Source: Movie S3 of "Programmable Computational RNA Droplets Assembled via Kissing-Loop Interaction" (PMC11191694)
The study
The authors build cell-free droplets from synthetic RNA. The building block is a branched motif of six RNA strands; four branches end in kissing loops that link motifs together. Two further arms carry toeholds, each designed to bind one microRNA (m1, hsa-miR-1307-3p; m2, hsa-miR-1204) and start strand displacement. They test how droplets respond to different microRNA inputs, as a molecular logic device.

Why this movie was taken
It is one of a set with different inputs (m1 and m2 together, m1 only, m2 only, buffer, or unrelated microRNAs). Here only m2 is added. No cells are present. Green is SYBR Gold, a nucleic acid dye, so bright objects are RNA condensates. Single-panel confocal time-lapse at 30 °C in a BSA-coated glass chamber under mineral oil. The printed clock (h:m:s) runs from 00:00:00 to 01:00:00 in the usable frames; its exact relation to input addition is not stated. Scale bar 50 µm.

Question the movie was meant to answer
What happens, if anything, to the droplets' shape, internal appearance and brightness over time when only m2 is supplied?

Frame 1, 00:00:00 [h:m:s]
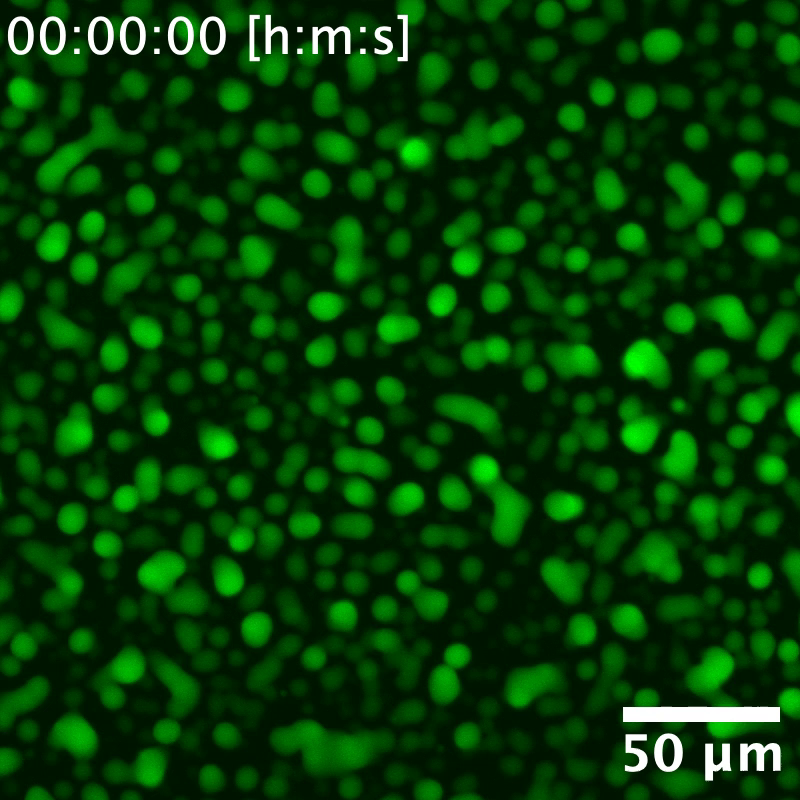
The RNA motifs have condensed into micrometre-scale droplets, held together by many weak, reversible contacts rather than by a membrane. Each motif is built from six strands, and its four kissing loops base-pair with loops on neighbouring motifs, so the motifs form a network that can rearrange and flow. Two further arms are sensors: m1 or m2 binds its matching toehold and displaces a strand in the motif. Only m2 is supplied here, so the experiment asks whether opening one arm is enough to weaken the network. If the design needs both inputs to cut the motif apart, which is my guess, the droplets should survive.

The network is intact now. SYBR Gold reports RNA concentrated in dense bodies, mostly about 5–12 µm across, against a dark surrounding phase. Their interiors are smooth, with no clear vacuoles or dissolving edges. Many droplets are round, as surface tension would make a liquid, but others are peanut-shaped, bent or joined in short chains. These are probably droplets caught partway through fusion, implying a viscous material that relaxes slowly. Brightness differences between droplets probably reflect size and focal height as much as RNA density, so each droplet is best compared with itself over time.

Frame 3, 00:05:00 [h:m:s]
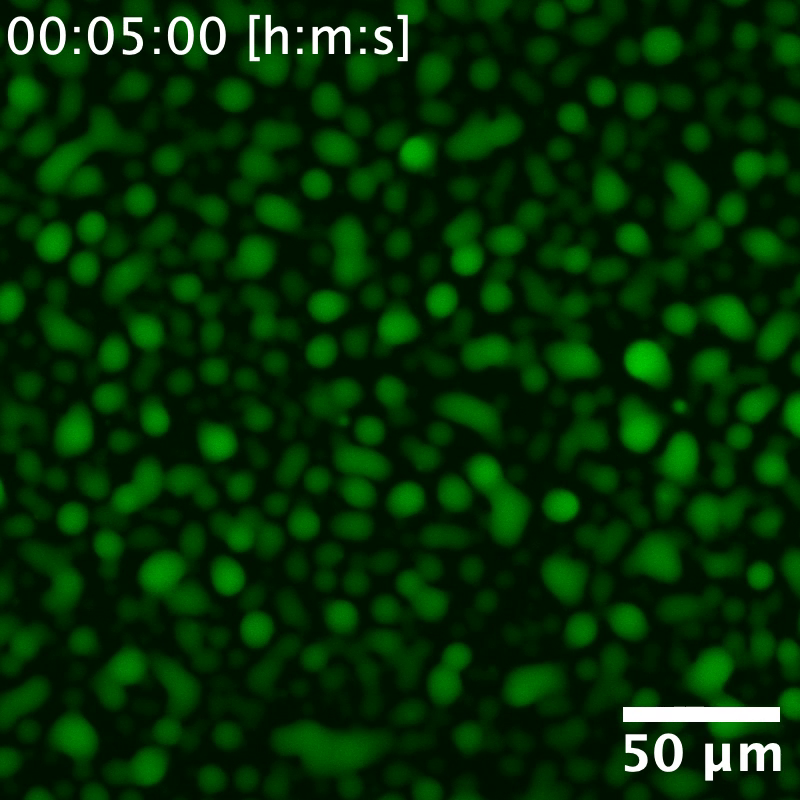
The droplets are coarsening by fusion: their RNA network still holds together but flows, so surface tension can pull touching droplets into one. Several pairs that touched at the start now share one smooth outline, including two side-by-side spheres that became a short rod and a small droplet absorbed into its larger neighbour as a teardrop. Kissing loops must be breaking and re-pairing across the contact, and the fresh fusion products are not yet round after five minutes. Larger bent bodies have barely straightened, which supports the earlier reading of a viscous, slowly relaxing liquid.

SYBR Gold signal has dropped by about a quarter, yet the droplets have not shrunk, hollowed or frayed. Droplets given only buffer lose a similar fraction over the same five minutes and then hold steady, so this first drop does not need m2 and is not steady bleaching either. Probably the droplets are settling and flattening on the glass, or the dye is redistributing after mixing. So far, nothing here reports m2 acting on the network.

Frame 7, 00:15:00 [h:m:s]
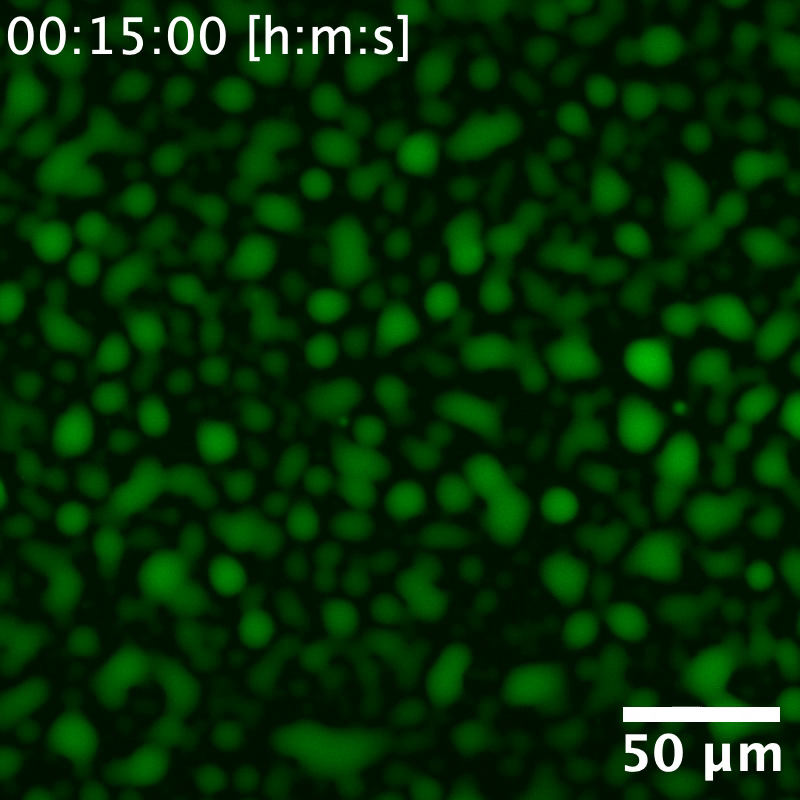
The RNA droplets keep fusing and relaxing, so the kissing-loop network remains cohesive yet able to rearrange. A snowman-shaped pair has become one smooth oblong, a peanut-shaped body has lost most of its waist, and a larger dumbbell's neck has thickened. Bodies roughly 10 µm across take about ten minutes to do this, so material flows at only around a micrometre per minute, consistent with loops having to unpair and re-pair as motifs move past one another.

Meanwhile new contacts form: neighbouring droplets have joined into arches and a horseshoe, so irregular shapes persist because joining outpaces rounding. Most droplets barely move, so they probably rest on the glass, where adhesion could also slow rounding.

Isolated round droplets keep their size and smooth interiors, with no vacuoles, and SYBR Gold dims only slightly further. Since the start the number of separate droplets has fallen by about a third; it falls by a similar 30% with buffer and 29% with unrelated microRNAs. This fusion is therefore the resting behaviour of the network, and no effect of m2 on its flow is evident yet.

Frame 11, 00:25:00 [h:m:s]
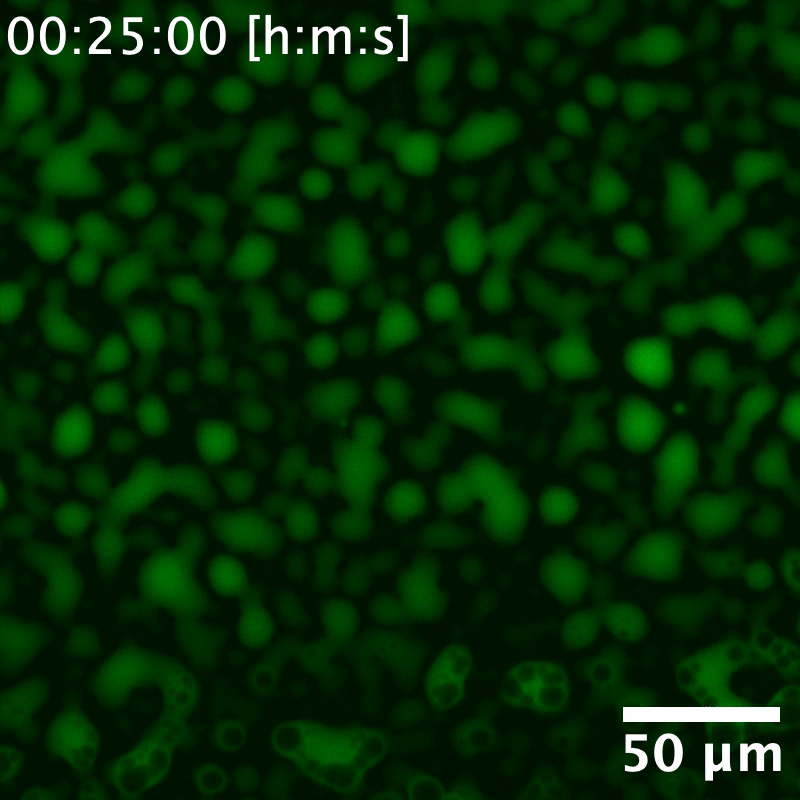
The RNA droplets along one edge of the field have abruptly begun to hollow out. They were smooth at 20 minutes, but five minutes later contain round, RNA-poor vacuoles. Small droplets are mostly rings around one vacuole, while larger ones carry several near their surface around a still-dense core. Farther in, one droplet has only a tiny pit and the rest are smooth, including the arch and new chains; these smooth droplets nevertheless dimmed by about a tenth, faster than before.

This pattern suggests that m2 is diffusing in from that side and entering droplets from their surface. Droplets given buffer, unrelated microRNAs or m1 alone show no vacuoles in the hour, so routine addition, salt or drying effects are unlikely, although each condition is a single movie. With m1 and m2 together, vacuoles also start near one edge. Displacing a strand probably frees small RNA products inside; in DNA nanostar droplets cut by an enzyme, trapped fragments inflate vacuoles osmotically (PMC10275875). Rims and outlines persist, so cohesion is reduced, not lost. If m2 is only now arriving, the earlier fusion and dimming need not reflect it.

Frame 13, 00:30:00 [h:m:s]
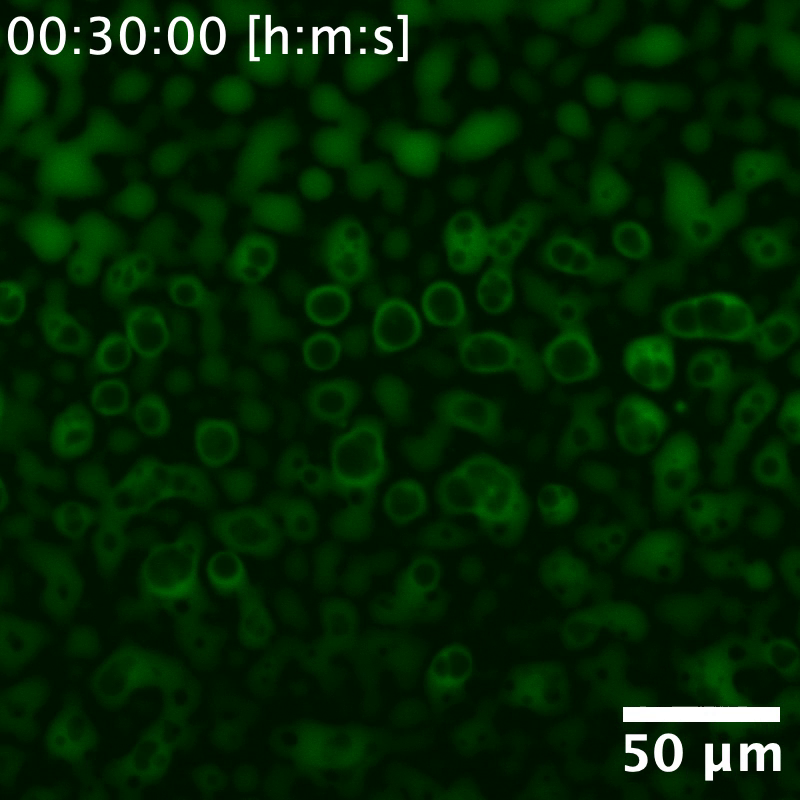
The hollowing is spreading through the droplets as a front, which strengthens the case for m2 diffusing in from the edge where it began. Within five minutes it advanced roughly 130 µm, so smooth droplets in the middle of the field are now vacuolated, while those at the far side remain solid. Compact droplets often become thin-rimmed shells around one vacuole; larger or irregular ones carry several.

Many shells are slightly wider than the droplets they came from, and the horseshoe has filled out. Probably displaced strands or freed motifs build up inside faster than they escape and draw in water, while an RNA-rich rim still linked by kissing loops holds together.

Behind the front, several small rings have faded and multi-vacuolated bodies have partly refilled, although some vacuoles remain. My view that slow flow traps these pockets therefore needs softening: many are transient. Probably they vent or collapse and the surviving network reseals, although focus could hide some. So m2 disturbs the droplets without dissolving most of them so far.

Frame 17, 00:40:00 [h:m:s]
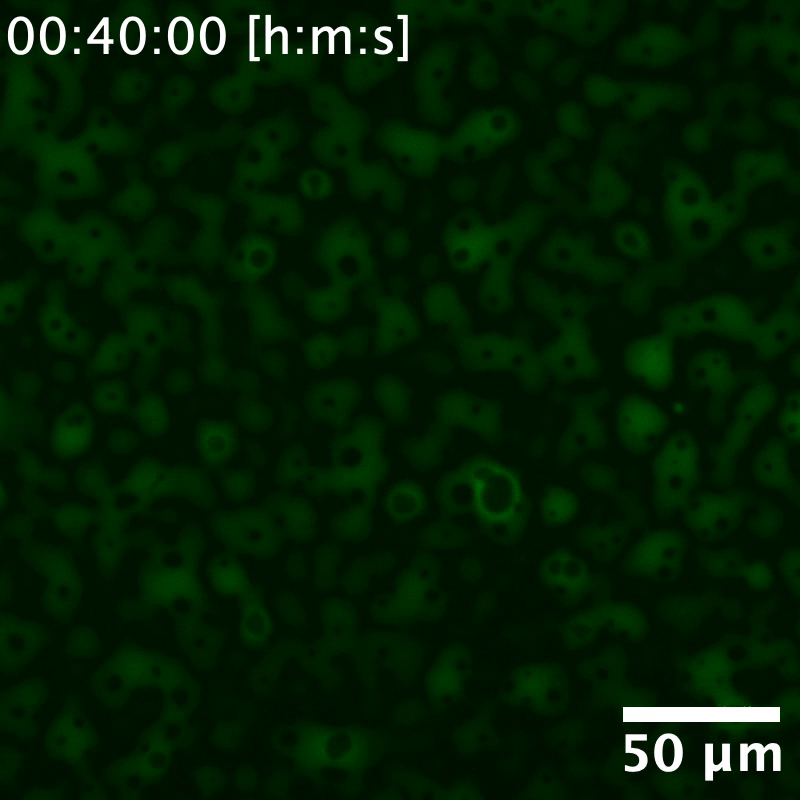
The vacuolation wave has crossed the field and is largely over, leaving droplets that are still condensed but much dimmer. Far-side droplets, solid at 30 minutes, became rings or multi-vacuolated bodies by 35; mid-field shells had already mostly refilled by then. Now most droplets are continuous RNA bodies with a few vacuoles, roughly 2–5 µm wide. Probably the vacuoles vent or shrink once m2 or solute levels even out, and intact kissing loops let the RNA-rich phase flow back. One large body instead has a prominent, newly enlarged vacuole with a bright rim, so some pockets still grow or merge.

Far-side droplets had begun to dim while still solid, then lost nearly half their remaining SYBR Gold signal in the five minutes in which they hollowed. Steady bleaching cannot explain that step, and buffer droplets hold their signal over the same period. The RNA is probably less densely packed, or SYBR Gold binds less. Some RNA may also have left: the surroundings look dark, but they stay almost as dark in the m1-plus-m2 movie, where droplets dissolve. Because the buffer, unrelated-microRNA and m1-only movies show no such wave, m2 is its most likely trigger.

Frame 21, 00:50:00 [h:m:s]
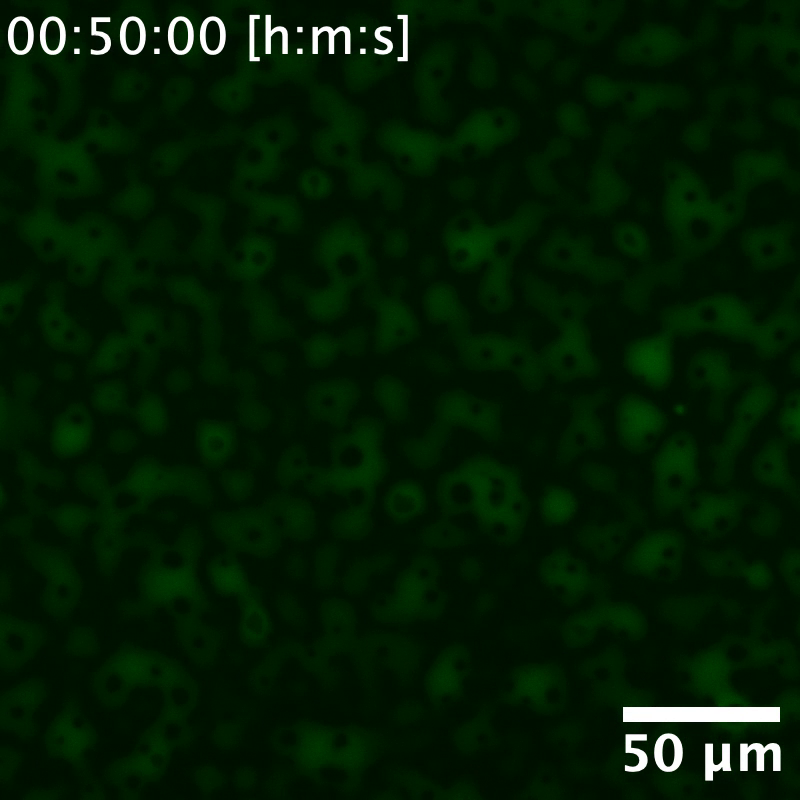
The RNA network has settled into a nearly steady, still-condensed state, with the last large disturbance resolving. The prominent vacuole, roughly 12 µm across its rim, had lost that bright rim by 45 minutes while still open, and by 50 had collapsed into a cluster of small pockets, so its enlargement was transient. Probably it vented and RNA-rich material flowed back into the space. Elsewhere a few vacuoles have shrunk, and a droplet with two large pockets now shows mainly one. Many others of about 2–5 µm have barely changed, so my earlier trapping idea still fits this residual population.

Irregular outlines, including a triangular body, have hardly rounded in ten minutes, whereas early droplets of similar size smoothed visibly in that time. Droplets given buffer or m1 alone also stop rounding by this stage without ever hollowing, so adhesion to the glass or slow ageing of the network is a better explanation than m2. SYBR Gold falls by roughly a further sixth, while all the controls lose only a few percent; bleaching alone may therefore not account for it, and continued RNA or dye loss is possible. Whatever reaction m2 caused has not dissolved the droplets.

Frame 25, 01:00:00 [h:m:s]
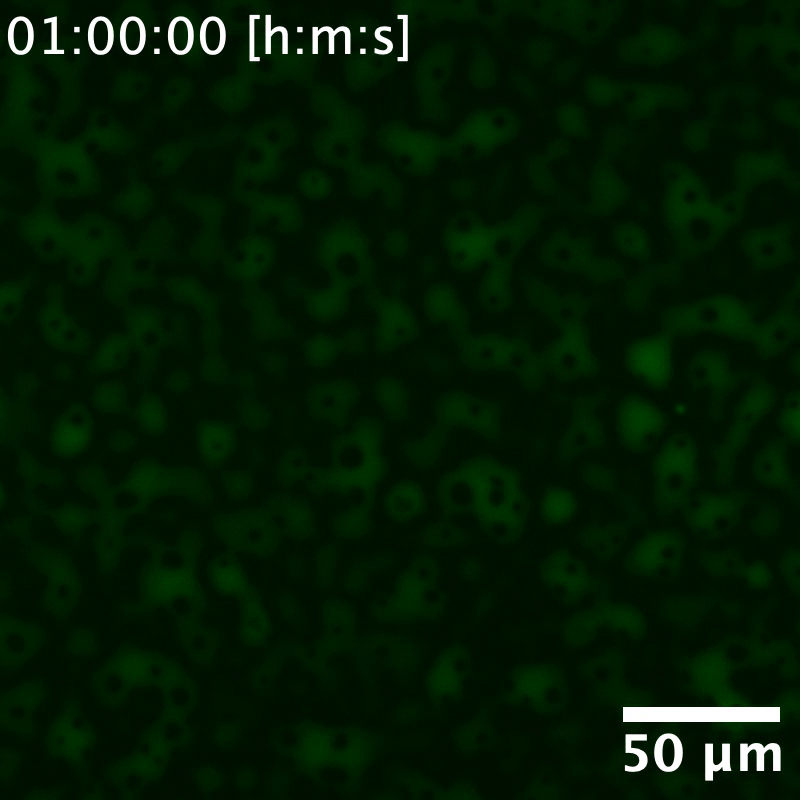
The RNA network ends the hour condensed and almost static, with only slow healing inside some small droplets. Several of the last ring-like droplets are filling in: one oval ring keeps only a small pit, and the vacuole in a narrow tail-like body is smaller and fainter but still visible. Kissing loops probably still exchange partners enough for RNA-rich material to creep into these pockets. Vacuoles in larger bodies have barely changed, so the trapping I described is best read as slow clearance in some droplets and lasting retention in others, perhaps where pockets lie farther from the surface or are pinned at the glass.

Triangular and branched outlines persist, with no clear new fusion, so shape relaxation is now very slow or blocked by adhesion. SYBR Gold dims by about another tenth, leaving little more than a quarter of the droplet signal present at 20 minutes; buffer droplets keep theirs.

With m2 alone, the droplets hollowed transiently and lost signal but did not dissolve. In the m1-plus-m2 movie the droplets hollow and are nearly gone by 30 minutes, while buffer leaves them smooth. That supports a two-input requirement for dissolution, but m2 alone is not without effect.

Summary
Six-stranded RNA motifs link through kissing loops into cohesive, membrane-free droplets. Their m1 and m2 arms sense microRNAs by strand displacement, and only m2 is supplied here. From 0 to 20 min the network behaved as a viscous liquid: smooth droplets fused and partly rounded over about ten minutes. SYBR Gold signal fell by a quarter in the first five minutes, then slowly. Buffer droplets fuse similarly and show the same first drop, so neither needs m2.

By 25 min droplets along one edge had hollowed. The change crossed mid-field by 30 min and the far side by 35 min, turning many compact droplets into thin-rimmed shells and larger ones into multi-vacuolated bodies. Probably m2 diffused in, displaced strands and made the network demix and take up water. Most shells had refilled by 40 min, so enough loop pairing survived or re-formed to restore continuous RNA-rich bodies. A last large vacuole collapsed by 50 min. At 60 min the droplets were dim and irregular, with small residual vacuoles, but still condensed.

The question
With m2 alone the droplets change but do not dissolve within the hour. Their shape goes from rounding and fusing (0–15 min) to partly swollen shells (30 min), then to irregular, nearly fixed outlines (40–60 min). Their interiors go from smooth to hollow and mostly back, with some vacuoles retained. Their brightness drops early as in every condition, dims slowly to 20 min, falls steeply as the wave passes (20–35 min) and ends at little more than a quarter of its 20 min value.

The other movies narrow the cause. Droplets given buffer, unrelated microRNAs or m1 alone never hollow, and from 20 to 60 min they lose about 1%, 15% and 12% of their signal. Droplets given m1 and m2 hollow from 10–15 min and are nearly gone by 30 min. So m2 is the likely trigger of the wave, and dissolution needs both inputs. This agrees with the study's account that one displacement leaves all four linking branches in place. Limits remain: one movie per condition, unknown arrival time of the input, and no direct readout of m2. Dark surroundings do not prove that RNA was retained, because they stay almost as dark when droplets dissolve.

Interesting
1. Vacuolation sweeps across the field and then reverses. A steep m2 gradient, or temporary build-up of displaced strands, could drive it; in enzyme-cut DNA droplets, trapped fragments inflate vacuoles that grow and burst (PMC10275875). The wave is certain and m2 as its cause is likely, since the controls lack it. Far-side droplets also dim before they hollow, so a molecular change may precede the visible one. Imaging fluorescent m2 alongside the droplets would test whether its arrival coincides with dimming and hollowing.

2. Vacuole number seems to follow droplet geometry: compact droplets often form one central vacuole, larger or irregular ones several. Pockets may merge before they can escape in small bodies. I am moderately sure of the pattern, less of the mechanism. Rapid three-dimensional imaging of size-sorted droplets would test it.

3. m2 alone hollows and dims the droplets, whereas m1 alone does neither within its hour, although each should permit one displacement. The m1 may not have reached the imaged field, or opening the m2 arm may loosen the network more. The difference between these two movies is clear, its cause open. Repeats with labelled inputs would show whether m1 arrived, and motif-label intensity would show whether RNA density, rather than dye binding, fell with m2. The later arrest of rounding is not part of this puzzle: it also occurs in buffer.

